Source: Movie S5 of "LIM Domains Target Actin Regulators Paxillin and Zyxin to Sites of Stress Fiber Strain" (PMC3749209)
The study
The authors film living, unperturbed mouse fibroblasts on fibronectin-coated glass by spinning disk confocal microscopy. They study strain sites: short regions where an actin stress fibre spontaneously thins and lengthens. They ask how two LIM-domain adaptor proteins, paxillin and zyxin, behave there.

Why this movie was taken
It goes with line scans comparing the two proteins along a stress fibre. The cells appear to be wild-type fibroblasts expressing paxillin-mApple and zyxin-GFP; the movie caption does not repeat this. The frame is a small greyscale crop with two stacked strips, labelled Paxillin (top) and Zyxin (bottom), presumably the same region in two channels. Brighter means more tagged protein. Actin is not shown. The printed clock runs from 00:00 to 29:30, read here as minutes:seconds, which is 30 s per frame over 60 frames; the methods state 10 s intervals, so the true spacing is unsure. No scale is given.

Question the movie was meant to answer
How does each protein's signal along the fibre change over time, and how do the two compare in place and timing?

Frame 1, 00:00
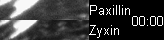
The fibroblast is holding itself to fibronectin through large focal adhesions, where integrins grip the matrix and adaptor proteins couple them to actin stress fibres, contractile bundles of actin, α-actinin and myosin II. Paxillin and zyxin are both concentrated in the same elongated, tapering adhesions at one end of the region, as expected of mature, load-bearing plaques; the signal there is saturated, so their relative amounts cannot be compared.

Away from these adhesions the two proteins already differ slightly. Paxillin is mostly an even haze, probably a cytoplasmic pool, with a small brighter patch at the far end that may be another adhesion. Zyxin forms faint patches against a darker background, perhaps on actin bundles, since in other work zyxin also sits at α-actinin-rich points along stress fibres. Actin is not labelled, so the fibre's path is inferred.

Myosin pulls on these fibres continuously, and a weak stretch can give way, thinning and lengthening. Zyxin is known from earlier work to gather at such strain sites and bring in α-actinin and VASP for repair. The experiment asks whether paxillin, classically an adhesion protein, comes too, and when and where relative to zyxin. Neither protein shows a strong accumulation between the adhesions now, so this serves as a baseline, with no clear strain site yet.

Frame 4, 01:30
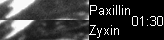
The zyxin-marked fibre region creeps toward the large focal adhesion, while the adhesion holds its inner edge. The apparent sideways steps of the plaque, in the first 30 s and again at 01:30, are shared by the far patch and the zyxin patches in both channels, so they are shifts of the whole field. Once these are discounted, the edge facing the region barely moves, and there is no sign here of an adhesion sliding over the matrix.

Zyxin's faint patches keep their arrangement and draw slightly closer to the plaque, most clearly the patch nearest it. Because they move as recognizable units, they are probably attached to a structure such as actin bundles, which myosin could be pulling toward this anchor. Paxillin stays hazy there and marks no patches to follow.

The plaque itself is growing at its outer side, where paxillin begins to advance into the notch that separates it from its neighbour. Neither protein brightens distinctly between the adhesions, so a slow flow of the fibre toward its anchor is not by itself evidence of a strain site.

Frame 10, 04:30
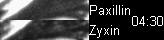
The fibre region begins to stretch before either protein forms a band on it. A zyxin patch midway along it slides toward the large focal adhesion, while the patch near the far end stays almost in place, so the stretch between them lengthens by something like 15 percent by 04:30. The two patches may not lie on one fibre, but a fibre yielding between an anchor that pulls and one that holds would look like this.

The large adhesion keeps its inner edge fixed and grows on its outer side instead. Paxillin fills much of the notch between the plaque and its neighbour, while zyxin advances there less, so the plaque is probably enlarging with paxillin leading. Growth under load would fit, though force is not measured.

A band at the border of the region becomes more prominent in both proteins, but it gains only in steps, at 03:00 and 04:30, when the whole field shifts, and is flat between them. It is probably a neighbouring adhesion moving into view, with no real recruitment shown.

Zyxin's patches show no lasting enrichment and paxillin remains mostly diffuse, so there is still no clear strain site in the interior.

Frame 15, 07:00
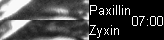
The fibre region between the adhesions now stretches faster and recruits paxillin abruptly, making this the first strong candidate for a strain site. Paxillin stays diffuse until about 05:30, shows a faint elongated haze at 06:00, and by 07:00 forms a distinct band, brightest toward its end away from the large adhesion. The adhesion's inner edge barely moves and the band brightens where there was none, so binding from the cytoplasmic pool is more likely than a plaque sliding in.

Meanwhile the zyxin patch at the band's near end slides on toward the large adhesion at roughly twice its earlier pace, while the far patch stays put, so the distance between them is now about 45 percent greater than at 00:00. Paxillin gathers in that lengthening stretch. Zyxin also starts to rise at about 06:00–06:30, but much less steeply, as a streak strongest at the sliding patch. The two onsets are thus nearly together, and the difference is in speed, subject to display contrast.

A stretched fibre probably exposes binding sites for LIM-domain proteins. Fibres damaged by a probe in other work also gather paxillin slightly before zyxin, without the integrin, talin or ILK of a new adhesion (PMC3711034). A nascent adhesion cannot be excluded without actin, but the local lengthening makes it less likely.

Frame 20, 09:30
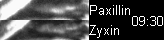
The candidate strain site is growing along its long axis while the fibre continues to stretch, and zyxin fills in behind paxillin. The original paxillin band persists and fades out toward the large adhesion. From about 08:00 a fainter paxillin arm appears on its other side, links to it by 09:00 and concentrates into a second bright focus by 09:30. This arm runs along a faint zyxin strand that was there before any recruitment, which suggests that paxillin is loading onto an existing fibre.

The near end of the track, marked by the zyxin patch, keeps moving quickly toward the nearly stationary large adhesion, and the first paxillin focus is drawn the same way while the arm forms beyond it. A stretch of fibre lengthening and exposing new binding sites explains this better than separate recruitment to fixed segments.

Zyxin brightens steadily through the interval, first near the sliding patch and then along the arm, over nearly the same path and more evenly than paxillin. Paxillin mid-band already had at 07:00 about three-quarters of the signal it shows at 09:30, whereas zyxin had under a third, so zyxin builds up more slowly after a nearly shared start.

The extended track on a moving fibre makes a single nascent adhesion unlikely, though a chain of small adhesions remains possible. Thinning cannot be seen without actin.

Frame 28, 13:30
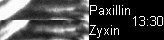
The candidate strain site consolidates as the fibre's stretching slows. The zyxin patch at its near end, which had been moving quickly toward the large adhesion, slows markedly from about 11:00, so the fibre has probably nearly stopped yielding. Paxillin's two foci join into one continuous band by 11:00, as the gap and the offset between them disappear. The straighter path could mean the fibre is carrying tension again, though actin would be needed to show this.

The two proteins now diverge in timing. Paxillin is strongest at about 10:30–11:30 and has lost roughly a quarter to a third of its added signal by 13:30, more than the dimming of its surrounding haze, so release is likely although bleaching may contribute. Zyxin keeps gaining and is clearest at 13:00–13:30, consistent with its known role in sustaining repair through α-actinin and VASP, neither imaged here.

They also differ in place: zyxin keeps a patch toward the large adhesion where paxillin has faded to haze. This is the patch that travelled there with the stretching fibre, now brighter than before, so it is probably zyxin bound to the fibre itself. A maturing adhesion could likewise gain zyxin late, but would not explain that travel.

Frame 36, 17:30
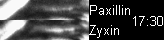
The candidate strain site loses paxillin while holding its zyxin, so the two proteins' timing separates further. Paxillin's band stays fairly clear until about 15:30, then weakens into a faint, uneven track by 17:30, when about 40 percent of its peak added signal is left, without shortening much. Zyxin reaches its broad maximum at about 14:30–15:30 and is only slightly lower by 17:30, strongest mid-band, with a dimmer extension toward the large adhesion. Paxillin's haze dims more slowly than its band, so bleaching can explain only part of the loss, and paxillin is probably unbinding faster than it is replaced.

If this is a strain site, paxillin's binding sites may be closing or being occupied by other proteins as the fibre is reinforced, while zyxin remains with its repair partners. On mechanically damaged fibres in other work, paxillin likewise leaves somewhat before zyxin (PMC3711034), which favours the stress-fibre reading.

The large adhesion goes the other way and gains zyxin. Its outer part, patchy in zyxin at 13:30, fills in by about 16:00, while its inner edge stays nearly in place and paxillin remains saturated. Adaptor loss along the fibre is therefore local and not shared by its anchor, although saturation would hide small changes in paxillin.

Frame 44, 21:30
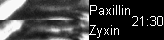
The candidate strain site is now in a slow release phase, and paxillin is leaving well ahead of zyxin. Paxillin's band is still traceable at 18:00, but flattens to a dim streak by about 19:30 and is barely above the cytoplasmic haze at 21:30, with about a fifth of its peak added signal left. It fades without retracting toward either end, so paxillin probably unbinds along the whole stretch as its binding sites close or are covered.

Zyxin holds the same path, though less evenly: its mid-band focus stays as bright as before while the link to the outer segment thins, leaving two foci by 21:30. Repair may be finishing at different rates along the fibre, but without actin this is a guess. The two foci keep their spacing, so the stretch between them is no longer lengthening.

The large adhesion's end facing the site recedes slowly, and the zyxin foci shift the same way by a similar amount, so much of this is fibre and anchor moving together. Its zyxin also drops below saturation in places while paxillin stays saturated, so zyxin is either leaving this plaque or bleaching. The steady mid-band focus argues against much bleaching of zyxin.

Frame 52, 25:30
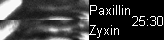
The large focal adhesion is now losing zyxin from the end facing the strain site, while paxillin stays saturated along its shrinking plaque. That end recedes slowly in both proteins. Zyxin there then dims sharply between 24:00 and 25:00 and is patchy by 25:30. So abrupt and local a loss, with little zyxin change at the strain site, points to release rather than the bleaching raised earlier, although saturation could hide some paxillin loss. In other work, zyxin leaves adhesions quickly when actomyosin tension falls, so this end is probably unloading and disassembling. The force itself is not measured.

The candidate strain site has nearly reached a plateau. Paxillin remains a faint streak just above the haze, while zyxin keeps its bright mid-band focus and weaker outer focus, dimming only slightly. The two proteins' order of loss is thus opposite in the two structures: paxillin first along the fibre, zyxin first in the adhesion. This suggests that different binding partners hold them in each place and further supports the stress-fibre reading.

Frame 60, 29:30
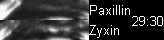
The large focal adhesion is disassembling from within, and paxillin now follows zyxin out. Zyxin keeps leaving the end facing the strain site, which falls to a dim remnant by 28:00–29:30, with bright zyxin left only deeper in the plaque. Paxillin there starts to dim at about 26:30–27:00, forms visible dark patches by 27:30 and is clearly depleted by 29:30. The plaque's paxillin outline barely recedes, so adaptors are probably unbinding across this end as tension falls, rather than the plaque sliding away. Paxillin thus trails zyxin by about 2.5–3 min, though its saturation may hide an earlier start. When contractility is blocked in other cells, zyxin likewise leaves adhesions before paxillin (PMC3767655), but tension is not measured here.

The candidate strain site changes little: paxillin's streak sinks almost into the haze, while zyxin keeps its mid-band focus undimmed and its outer focus fades by nearly a fifth. Along the fibre, then, paxillin built up fast and has largely left, while zyxin began almost as early, built up more slowly on nearly the same path and remains. This fits transient paxillin recruitment and longer zyxin-supported reinforcement, though repair itself cannot be seen without actin.

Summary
The fibroblast grips fibronectin through focal adhesions joined to contractile stress fibres. When a fibre stretch yields, adaptor proteins can gather there and aid repair. From 00:00 to 04:30 the large adhesion's inner edge stayed in place once shifts of the whole field are discounted, while its paxillin grew on the outer side and a zyxin patch on the fibre region crept toward it. That movement roughly doubled in speed at about 05:00–10:00 while the far end held, so the stretch between lengthened. Paxillin, diffuse until about 05:30, formed a distinct band there by 07:00. Zyxin began to rise at nearly the same time but more slowly. The track became continuous by 11:00 as the stretching slowed. Paxillin was strongest at about 10:30–11:30, zyxin at about 13:30–15:30. Paxillin then faded along its length, barely exceeding the haze by 21:30, whereas zyxin persisted in two foci to 29:30. The large adhesion gained zyxin until about 16:00–18:00, lost it sharply from 24:00 and lost paxillin from about 27:00, so it was probably unloading and disassembling. Actin, tension and repair were not imaged; the strain site is inferred.

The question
The movie answers this for one site. Paxillin and zyxin accumulate along nearly the same elongated path: neither is enriched as a band at 04:30, and both are at 13:30. Zyxin also extends toward the large adhesion, in a patch carried there by the stretching fibre. Their onsets are close, both detectable at about 06:00–06:30, but paxillin reaches half its maximum at about 07:00 and zyxin at about 09:00. Paxillin also leaves first: about a fifth of its added signal remains at 21:30, against about 70 percent for zyxin. Another movie of this study shows the same pattern, with a shared onset and earlier loss of paxillin, and mechanically damaged fibres do likewise (PMC3711034). Zyxin's earlier patches and display contrast could blur its onset, and bleaching may exaggerate paxillin's loss. The time spacing is uncertain, so the order is firmer than the intervals. Without actin, a chain of small adhesions remains possible, though the stretching argues against it.

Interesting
First, the fibre region was already sliding toward the large adhesion before paxillin arrived, sped up as paxillin arrived, and slowed as zyxin built up. Zyxin patches may thus serve as landmarks of strain where actin is not labelled, and their slowing may report reinforcement. Confidence is moderate for the movement, low for the cause, since this is one event. Labelled actin with tracking of such landmarks at many sites, with and without zyxin, would test it.

Second, zyxin settled into two separate foci, the mid-band one undimmed to the end, while the paxillin left at 21:30–29:30 was a faint streak. Different binding sites, such as α-actinin-rich repair points for zyxin, could explain this. The pattern is fairly clear, its cause a guess. Three-colour imaging with α-actinin, plus photobleaching recovery of each adaptor, would test it.

Third, the order of loss differed: paxillin left first along the fibre, but zyxin left first, by about 2.5–3 min, in the large adhesion. Different partners may hold the proteins in each place, with zyxin's hold in adhesions depending more on tension. Confidence is moderate, because saturation may hide early paxillin loss in the plaque. Unsaturated imaging with tension sensors, and local laser cutting of the fibre, would test it.

